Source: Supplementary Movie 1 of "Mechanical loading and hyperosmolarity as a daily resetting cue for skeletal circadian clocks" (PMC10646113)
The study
The authors culture cartilage and intervertebral disc tissue from clock-reporter mice, record the light the tissue gives off over several days, and test how mechanical loading and changes in the osmolarity of the medium affect its circadian clocks.

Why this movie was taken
It images directly, in live tissue, the kind of osmolarity test otherwise recorded as whole-explant traces. The sample is a piece of spine from a PER2::Luc mouse, in which firefly luciferase is fused to the clock protein PER2, so brightness (greyscale, bioluminescence with luciferin) reports PER2 level. The tissue was synchronised with dexamethasone at the start; after 3 days sorbitol was added to raise osmolarity by 200 mOsm. Single view, LV200 microscope with EM-CCD camera. The printed clock runs from 1 to 137 hours. The methods give one image per hour, but the file has 274 frames, so the frame interval is uncertain. No scale bar is given, and no structures are labelled in the first and last frames.

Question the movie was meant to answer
How does PER2::Luc signal in the tissue behave over time, before and after osmolarity is raised, and where?

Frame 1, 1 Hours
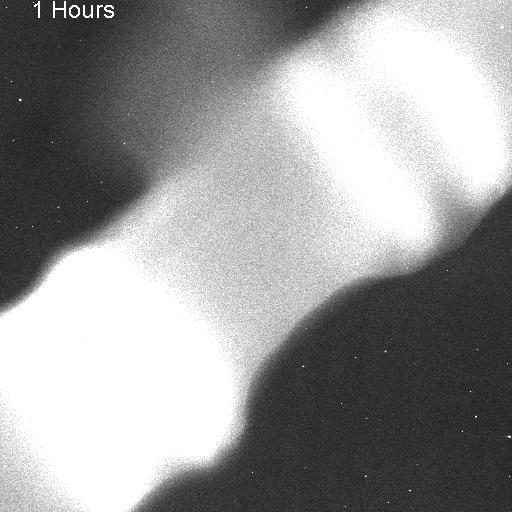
This is a living piece of mouse spine, in which discs and cartilage alternate with bony vertebrae. In its cells, BMAL1 and CLOCK switch on *Per2*, and PER2 protein then accumulates, represses its own transcription with CRY and is degraded, a loop of about 24 hours. PER2::Luc light follows that protein, provided luciferin, oxygen and ATP are sufficient. Disc cells have little blood or nerve supply, but in the body, daily loading squeezes water from their proteoglycan-rich matrix and raises osmolarity. Adding sorbitol on day 3 will test whether the osmotic part of that signal alone can act on the clock.

At 1 hour the tissue is alive and PER2::Luc is abundant, but unevenly so. A broad block at one end and two transverse bands toward the other glow strongly, while the waisted segment between them, probably a vertebral body, is dimmer. The bands are probably cartilage, perhaps growth plates or endplates flanking a disc, and the block probably a second disc region with its adjoining cartilage. Cell density and light scattering by bone could add to the contrast. Dexamethasone is known to induce *Per* genes through the glucocorticoid receptor, so some of this signal may be acute induction. The brightest regions are saturated, hiding their true PER2 level, and one frame cannot show rhythm or phase.

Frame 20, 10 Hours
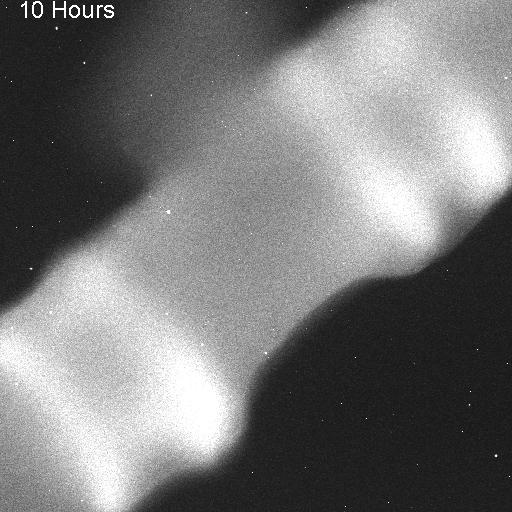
The tissue carries PER2 through a peak and into a decline. PER2::Luc rises after the first hour. In the vertebral segment, which stays below saturation, it is highest around 4-5 hours and falls from then on. The bands stay saturated until about 9-10 hours, which hides their own peaks, but by 10 almost every region is falling. The regions rise and fall roughly together, as expected if dexamethasone aligned their clocks, though scattered light could blur local differences. Probably *Per2* transcription is waning as PER-CRY represses BMAL1-CLOCK and the glucocorticoid response fades, while existing PER2 is phosphorylated and degraded. Loss of luciferin could also dim the light, so recovery of the signal next day is the test of a rhythm.

As saturation lifts, the block at one end resolves into two bright bands around a dimmer centre, matching the other end. This supports two disc units, with PER2-rich cartilage probably flanking each disc. Each band stays brightest, and saturated longest, toward one side of the spine, perhaps because cells there clear PER2 later or because cell density or tissue depth differs.

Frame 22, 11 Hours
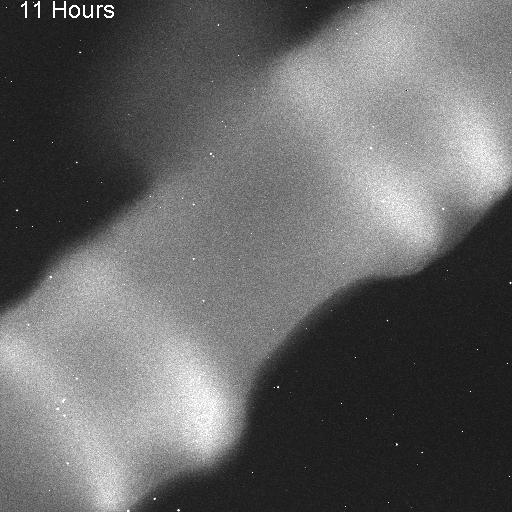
The cells are clearing PER2 faster than they replace it: PER2::Luc falls steadily over this hour in both disc units, the vertebral segment between them and the out-of-focus tissue beside it. Because luciferase is fused to PER2, the light should fall as the protein is destroyed. In other cells, casein kinase 1 phosphorylates PER2, β-TrCP tags it with ubiquitin and the proteasome degrades it within hours. A visible loss within an hour fits that turnover with little new synthesis, probably because PER-CRY is still holding *Per2* transcription down. This loss of repressor is what will later free BMAL1-CLOCK to restart the cycle.

The shared decline fits aligned clocks, though falling luciferin would also dim every region. The presumed cartilage bands remain brightest, and with most saturation gone, their contrast with the disc centres more likely reflects reporter or cell abundance than different timing.

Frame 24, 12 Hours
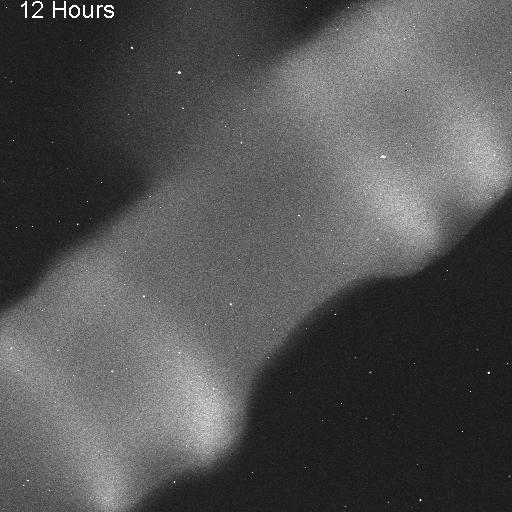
The cells of both disc units and the vertebra go on losing PER2 without pause: PER2::Luc drops through the whole hour, and no region levels off or turns upward. The presumed cartilage bands lose the most light but stay brightest, while the dimmer disc centres and vertebral segment lose less. That is what first-order breakdown would give if cells everywhere destroyed a similar fraction of their PER2 per hour, so the regions probably share a similar turnover and differ mainly in how much reporter they contain.

Repression need not lift as PER2 disappears. In mouse liver, CRY1 stays on BMAL1-CLOCK at DNA after PER levels have fallen, holding *Per2* off for several more hours. A similar late repressive phase here would explain why the decline continues with no sign of new synthesis. Luciferin usually lasts for days in such cultures, so its exhaustion is a less likely cause, though only a later rise can exclude it.

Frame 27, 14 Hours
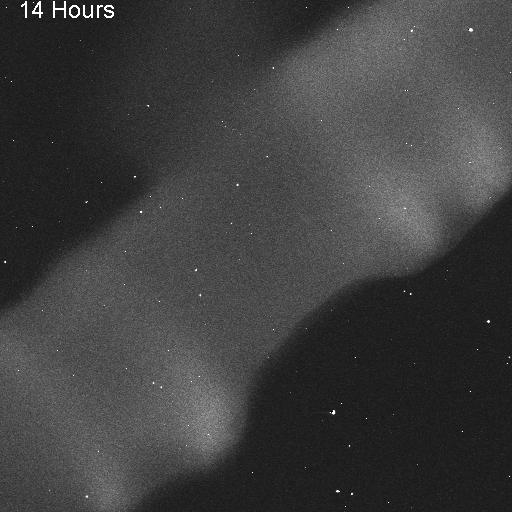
PER2 clearance continues through both disc units and the vertebra between them, now at its fastest. PER2::Luc falls in even steps from 12 to 14 hours with no rebound, so the cells are still not making enough new PER2 to offset its destruction. The presumed cartilage bands lose about 35-45% of their light above background, and the disc centres and vertebra a similar share. If the display is roughly linear, that means an apparent half-life of about two hours in every region. Any residual synthesis would make the true breakdown faster still.

The bands are now sinking toward the level of the disc centres and vertebra, yet their layout is unchanged and the whole tissue still glows above the medium. PER2 is therefore low but not absent. The tissue keeps its outline, giving no sign of collapse, although outline alone cannot prove that cells are healthy. With the peak 8-10 hours back, a roughly 24-hour clock should be nearing its trough, when weakening repression would let BMAL1-CLOCK restart *Per2*. No region shows that turn yet.

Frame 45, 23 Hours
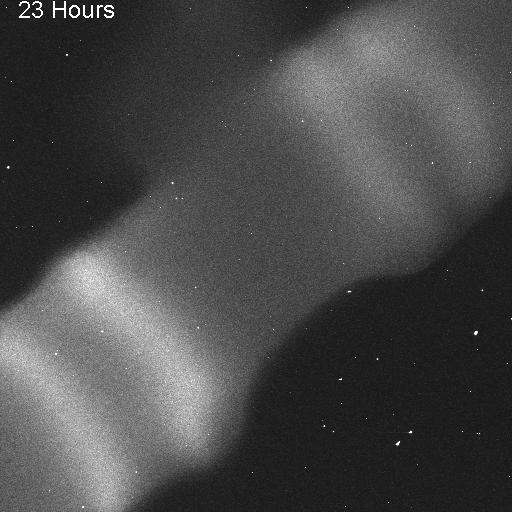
The cells restart PER2 production, so this is a clock and not a fading reporter. PER2::Luc sinks to a trough near 17 hours, turns up in the presumed cartilage bands by about 18, and climbs fastest after 21. Spent luciferin could not produce this recovery. CRY has probably released BMAL1-CLOCK, with *Per2* mRNA and then protein building up. A trough 11-13 hours after the peak fits a roughly daily cycle.

The return is uneven. One disc unit rises earlier and further; the other follows more weakly, while the vertebra only regains about its 14-hour level, some of it perhaps scattered light. Within bands the pattern changes too: the side that held PER2 longest during the fall is now relatively dim, and the opposite side leads. This corrects my earlier reading that such contrasts reflect abundance rather than timing: local phases probably differ by some hours, perhaps because dexamethasone aligned cells incompletely or different cell types respond differently.

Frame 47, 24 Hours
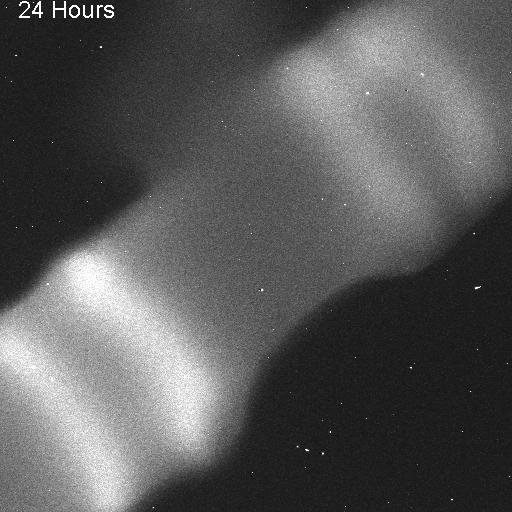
The cells are now in the steep accumulation phase, making PER2 well ahead of its destruction. PER2::Luc climbs without pause through this hour everywhere, and each region gains about 30-40% of its light above background: the bands of the leading unit, the bands and centre of the other unit, and the vertebra. BMAL1-CLOCK is probably still driving *Per2*, or recently made mRNA is being translated. In other cells, PER2 protein lags its mRNA by several hours, so transcription may already be slowing while the protein still rises.

The leading unit pulls further ahead in absolute light: the edge of its band nearest the vertebra begins to saturate, and its disc centre brightens too. Because the other unit and the dim vertebra climb in the same proportion, their smaller gains do not by themselves mean weaker clocks. They started this rise later from their troughs, and may hold fewer reporter cells or lose more light in depth; some vertebral light is probably scattered from the discs. The times of their peaks will help separate these. No region has levelled off, as expected if the next peak falls near 28-30 hours.

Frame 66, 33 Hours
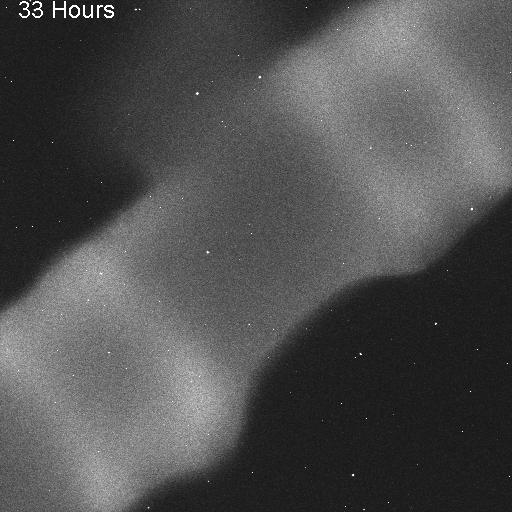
The clock completes its second PER2 peak and swings back into clearance. PER2::Luc in the leading disc unit forms a broad peak at about 25-29 hours, partly saturated, with its early side cresting first. The other unit and the vertebra peak lower, around 27-29. All then fall, steeply after 30, and by 33 hours the two units are similarly dim. That broadly fits the 28-30 hours I predicted, except on the leading unit's early side. The vertebra, which never saturates, puts this peak about 23-24 hours after the first, close to a daily cycle, although dexamethasone may have shaped the first peak and some vertebral light may be scattered.

Timing also differs within each disc. The presumed cartilage bands lead; the disc's outer rim then fills in, joining them into a ring around a dimmer centre. The rim is probably annulus fibrosus with a later phase, and the centre nucleus pulposus with less reporter or more light lost in depth. In the leading unit, the side that rose first also fades first, as in the previous cycle. This repeat strengthens the case for local phase differences as PER-CRY repression and PER2 degradation again take over.

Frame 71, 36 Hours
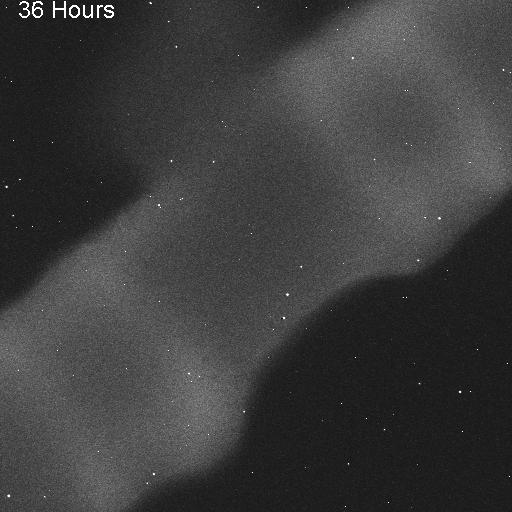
The cells keep clearing PER2 through the late falling phase of this second cycle. PER2::Luc drops at every step in both disc units, their rims and the vertebra between them, with no region levelling off or turning upward. The presumed cartilage bands lose about 40-50% of their light above background over about three hours, and the vertebra about 40%.

That apparent half-life of roughly three hours is longer than the two hours of the first decline. The first fall could have included a fading dexamethasone response, and cells may since have drifted slightly out of step, which would blunt the fall. This one follows a peak that arose with no reported new stimulus, so the clock's own repression and PER2 turnover are probably enough to produce it.

The rings around the disc centres fade into their surroundings, although one side of each unit still holds the most PER2, perhaps because its cells run later. If the cycle keeps its 23-24 hour spacing, the trough should fall near 40-41 hours, so the cells have probably not yet released *Per2* from repression.

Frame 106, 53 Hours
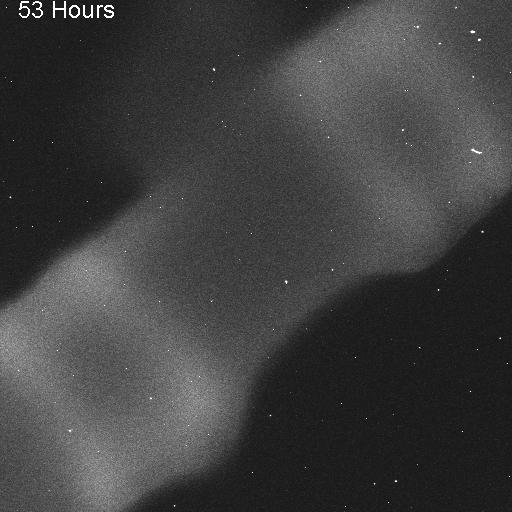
The cells run a third PER2 cycle with no new stimulus, so the rhythm sustains itself before sorbitol is added. PER2::Luc bottoms out around 39-41 hours in the leading disc unit and 40-42 in the other. It peaks near 48-51 and 50-53 hours respectively, with comparable regions about 2 hours later in the second unit, and the leading unit is already clearing PER2 at 53. Troughs and peaks lie about 23 hours after the previous ones, so the pace holds.

The order within the leading disc also repeats: the presumed cartilage bands restart first on the same side, the opposite side and rim follow, and at 53 hours that late side still holds PER2 while the early side fades. A lag preserved over successive cycles suggests stable local phase differences.

This peak is about half as bright in most regions and no longer saturates, and the swing from trough to peak shrinks to two- to three-fold. Damping in such cultures often reflects cells drifting out of step, though weaker individual rhythms or falling luciferin could contribute. The vertebra is dim, but its roughly two-fold swing is not much less than that of the later disc, and some of its light may be scattered.

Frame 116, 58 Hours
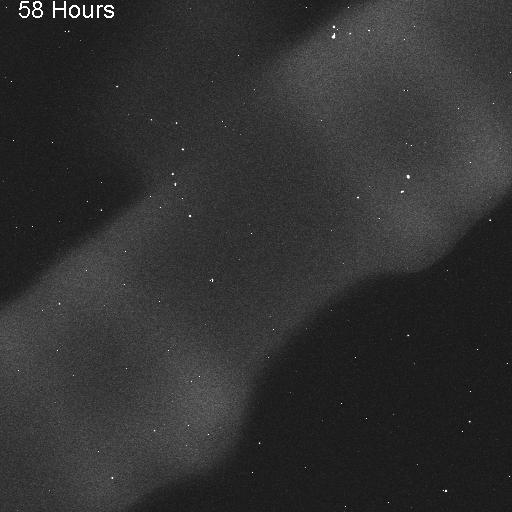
The cells move into the third PER2 clearance, again with no added stimulus. PER2::Luc falls steadily from 54 hours in both disc units and in the vertebra, with no upturn by 58. The leading unit, still the brighter of the two at 53 hours, loses the most, more than half of its light on the early side against roughly 30-40% across the other unit. The two units therefore end similarly dim, as expected if the leading one is further into its fall and the other, about 2 hours behind, is only coming off its peak.

The fastest part of this fall has an apparent half-life of about 3-5 hours, slower than the previous cycle's three. Part of the slow start is the rounded peak, but cells drifting out of step would also flatten the fall, because some would still make PER2 while neighbours destroy it. In both units the flank on the late side loses its light more slowly and stays bright as the opposite band ends fade, so the same phase gradient across the spine probably runs through both discs.

A 23-hour cycle puts the next troughs near 62-65 hours, so sorbitol at about 72 would probably reach cells near their PER2 peak.

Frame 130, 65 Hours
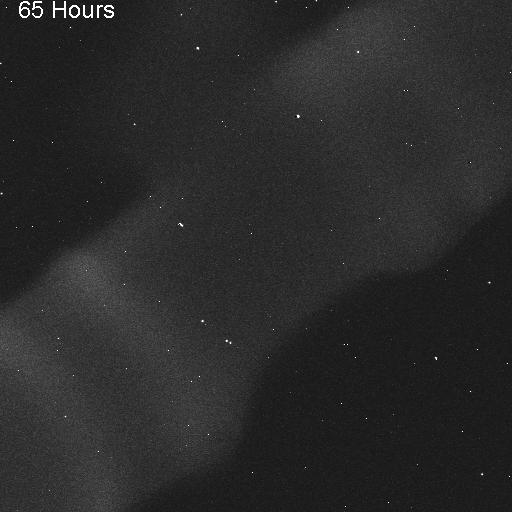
The leading disc unit starts its fourth PER2 cycle while the other is only reaching its trough. In the leading unit, PER2::Luc bottoms out around 61-62 hours. The two presumed cartilage bands then brighten from about 63, on the same side of the spine that restarted first before, while the opposite flank is still losing PER2. *Per2* has probably escaped CRY repression earlier in these band cells, and synthesis now exceeds breakdown. The disc centre between them stays dim.

The other unit falls until about 64 hours. By 65 only its edge on that same early side brightens slightly, while its far flank still fades, so both discs may share a gradient of phase across the spine. The vertebra stays low, with no clear upturn.

The leading unit's trough comes about 22 hours after its last, so the pace holds despite damping. Sorbitol at about 72 hours should therefore meet cells at different phases, with the leading unit closest to its peak.

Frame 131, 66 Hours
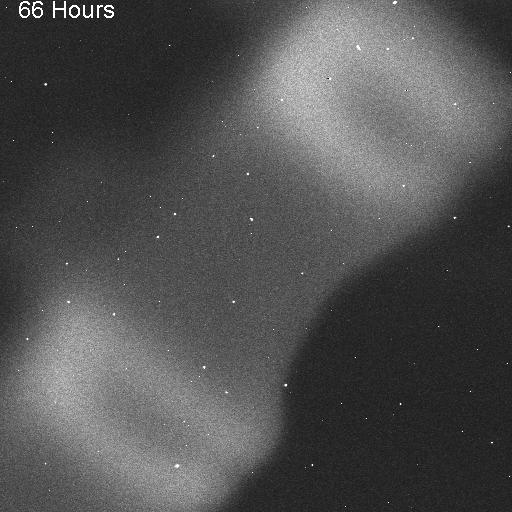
Sorbitol was probably added at this break, earlier on the printed clock than the 72 hours I assumed. The spine piece is shifted and turned between consecutive frames, as if the dish had been handled and refocused, so the real gap may exceed the half hour the clock allows.

PER2::Luc is about three- to six-fold brighter in the later disc unit, and roughly three-fold in the leading unit and the vertebra. Earlier cycles never climbed this fast. The unit that was barely leaving its trough now at least matches the leading one, and its late flank and rim also glow, so both discs form rings around dim centres. Uniform brightening alone would not erase that lag.

Cells may have run on toward their peak during an unrecorded gap, or hyperosmotic stress may have induced PER2 across phases and begun to align the clocks. A gap alone is unlikely to explain the later disc, which already exceeds its previous peak despite the damping. Fresh luciferin or a changed exposure could inflate the light everywhere; the medium also glows more, as it did in the first frame. Refocusing could alter the pattern. The timing and order of the next trough should help separate these.

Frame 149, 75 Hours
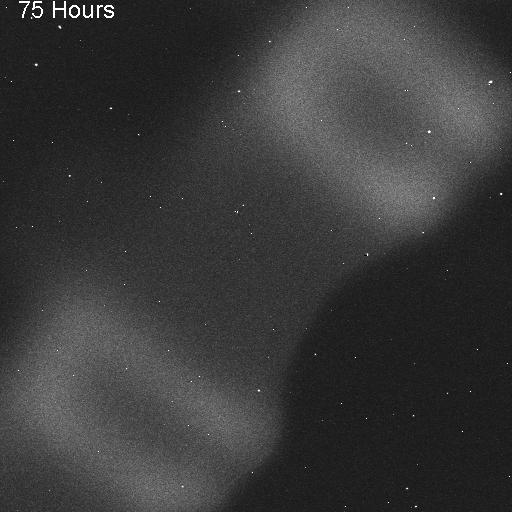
The whole tissue passes through a PER2 peak together and enters clearance, so the brightening at 66 hours was not just a lasting gain in light output. PER2::Luc dips in much of the tissue by 67 hours as the medium also dims, so handling probably inflated the first reading. It then climbs to a peak at 70-71 hours in both discs, their early and late sides and the vertebra, and falls steeply after 72. In the previous cycle these regions peaked over about 5 hours, with the units about 2 hours apart.

Most regions lose about half their light above background from 72 to 75 hours, faster than in the previous cycle. Cells destroying PER2 more in unison would give this sharper fall. The peak comes about 5 hours after the break, much as the first came 4-5 hours into the dexamethasone-started recording, so cells may have answered with a shared pulse of *Per2*. Hyperosmotic signalling has therefore probably begun to align the clocks; mTORC2-AKT-GSK3β is one candidate route, since AKT-GSK3β controls BMAL1 stability in other cells (PMC2797305). An unrecorded gap still makes the exact phase shift uncertain.

Alignment is incomplete: in the previously later disc, the band end beside the spine's free edge keeps PER2 longest. Recovery from the coming trough would show that cells are cycling, not failing under stress.

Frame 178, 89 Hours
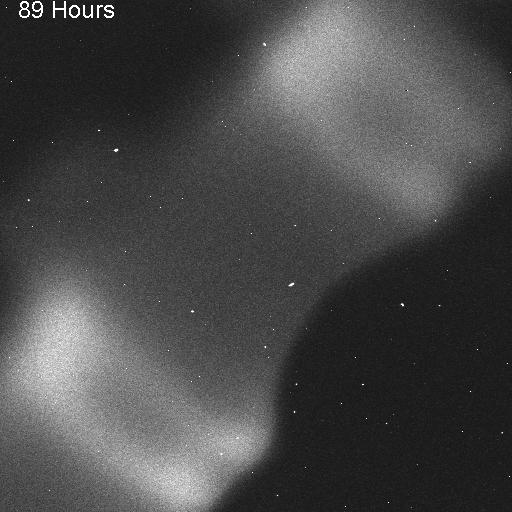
The cells pass through a trough and restart PER2 production, so they survived the osmotic stress with working clocks. PER2::Luc falls to a minimum near 80 hours in the previously leading disc and 80-83 in the other, then rises, fastest between about 83 and 87, and by 89 hours stands well above its level at 75. The vertebra follows at a lower level, also rising more than three-fold. CRY has probably released BMAL1-CLOCK, as in earlier cycles.

Most comparable regions of the two discs now rise within about an hour of each other, and the swing from deep trough to strong rise supports renewed synchrony. Fresh luciferin would scale trough and peak alike, so it cannot by itself explain this greater contrast. On the printed clock the trough follows the last by about 17-19 hours, shorter than the 22-23 hour cycles before, as expected if the osmotic change reset the clocks, but any unrecorded gap at the break would make the true interval longer.

Alignment stays partial. In the previously later disc the flank away from the free edge, probably annulus, leads the rise and the free-edge band ends, which had cleared PER2 last, turn 2 hours behind it. In the other disc the flank and the free-edge ends turn together, with the bands between them only slightly later. The old phase gradient across the spine therefore persists mainly in one disc.

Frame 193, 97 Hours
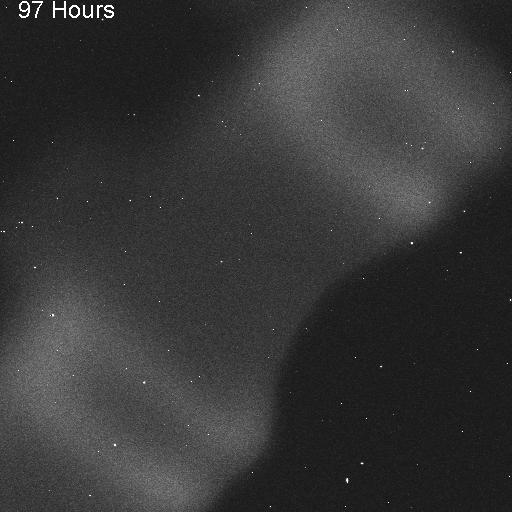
The cells complete a full PER2 cycle after the osmotic change and re-enter clearance, so the renewed synchrony outlasts the disturbance at 66 hours. PER2::Luc crests at about 90-91 hours in the previously leading disc and 90-92 in the other, a lag of an hour or less except at the free edge, then falls fastest after 93. The brightest flank loses about half its light above background from 93 to 97 hours, nearly as steeply as after the previous peak. Many cells are therefore probably destroying PER2 together while PER-CRY again holds *Per2* off.

On the clock this peak follows the one near 70 hours by only 20-21 hours, a little shorter than the earlier pace. The peak near 70 may have been partly a pulse set off at the break, so this first interval may reflect a transient phase shift more than a lasting acceleration. The next trough will help separate the two.

In the previously leading disc the far flank and the free-edge band ends dim most, and about equally, leaving a fainter, more even ring around a low-PER2 centre. In the other disc the far flank falls first, while the free-edge band end of the vertebral side holds PER2 longest, so a phase gradient remains there. The vertebra loses about the same share of its light as that disc's bands.

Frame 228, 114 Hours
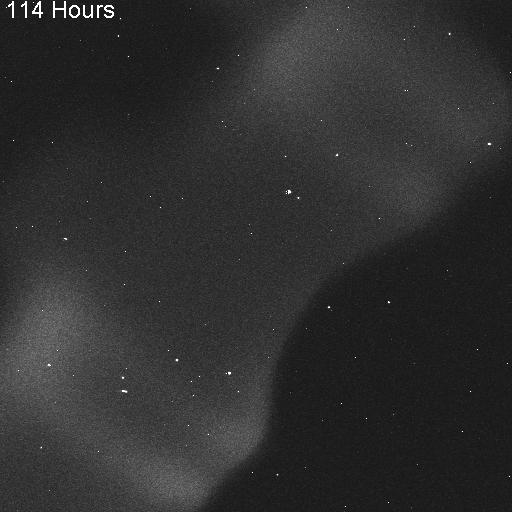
The cells finish clearing PER2, restart it and reach another, weaker peak. PER2::Luc falls to a trough near 103-104 hours in the previously leading disc and 104-106 in the other, when both discs and the vertebra barely exceed the medium. Most regions of the second disc follow the first by an hour or less, and its free-edge band ends by about 2 hours. This trough follows the last by about 23-24 hours, supporting a one-time phase shift rather than a faster clock.

The order within the two discs now differs. In the disc that led before the break, the band ends beside the free edge turn up first, at about 103 hours, an hour before the opposite flank. In the other disc the flank away from the free edge leads, as in the last rise, and the free-edge band ends hold residual PER2 longest. The internal phase gradient therefore persists in one disc and has slightly reversed in the other.

PER2::Luc is cresting by 114 hours, at or below its 97-hour level and only about a third of the previous peak in the discs. Cells drifting apart would lower the peak but also fill the trough. Because the trough was deep, falling luciferin or less PER2 per cell probably contributes to the damping.

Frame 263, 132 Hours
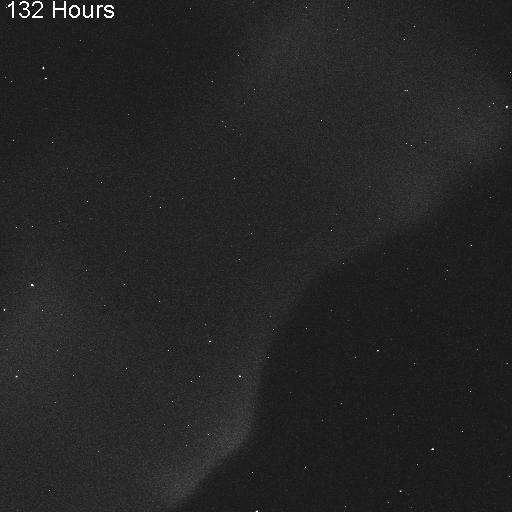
The cells complete another PER2 cycle and begin a further restart, so their clocks still run more than two days after the osmotic change. PER2::Luc crests near 113-114 hours, about 22-23 hours after the last peak, then fades in both discs and the vertebra, fastest between about 117 and 123. Over most of the tissue it bottoms out around 127-130, again roughly 23-24 hours after the previous trough. That steady spacing supports a one-time phase shift.

The free edge of one disc, which was already about an hour ahead at the last restart, now leads by more. Its PER2 turns up near 124-125 hours, only about 22 hours after its own last trough, and is clearly brighter by 132, while the opposite flank turns near 127 and returns only faintly. Edge cells may be running faster, or, lying next to the medium, may simply have better access to luciferin and oxygen, which would raise their light but not so easily their timing. The edge also recedes, but the disc interior moves the same way, so this is mostly movement of the whole piece and gives little evidence of shrinkage.

The damping continues, probably through falling luciferin or less PER2 per cell, with renewed drift between cells also possible.

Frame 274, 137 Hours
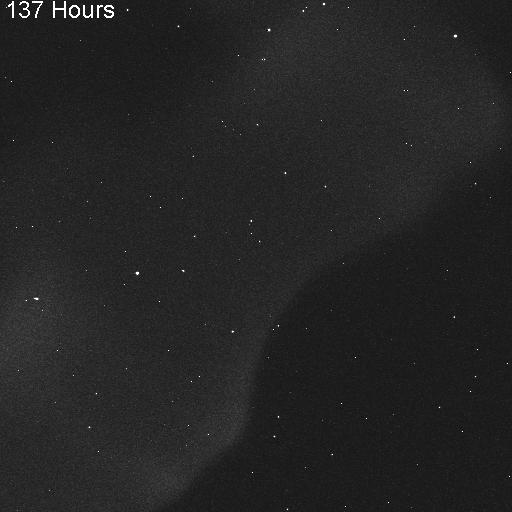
The cells are near the top of a weak last PER2 peak, and different parts of each disc reach it at different times. At the free edge of the disc that brightened first, PER2::Luc crests at about 133 hours, then loses about a fifth of its light by 137, while the opposite flank is still rising slightly or holding. The other disc's free edge also dims, leaving its faint ring more even. Better luciferin or oxygen access could make the edge brighter, but would not by itself explain this order, so edge cells probably now run 3-4 hours earlier. Their crest comes about 20 hours after their last, against about 23 for the flank, so they may also be cycling faster. The whole piece keeps sliding slightly, which explains most of the edge's retreat, though failing edge cells could still lower their light.

The flank is near a crest about 23 hours after the 114-hour peak, so the pace of the clock probably persists there. The renewed synchrony is therefore probably loosening about three days after the osmotic change, adding to a damping that lower luciferin or PER2 per cell may already cause. The movie ends before the next trough, and without an untreated piece it cannot prove that osmolarity alone did the resetting.

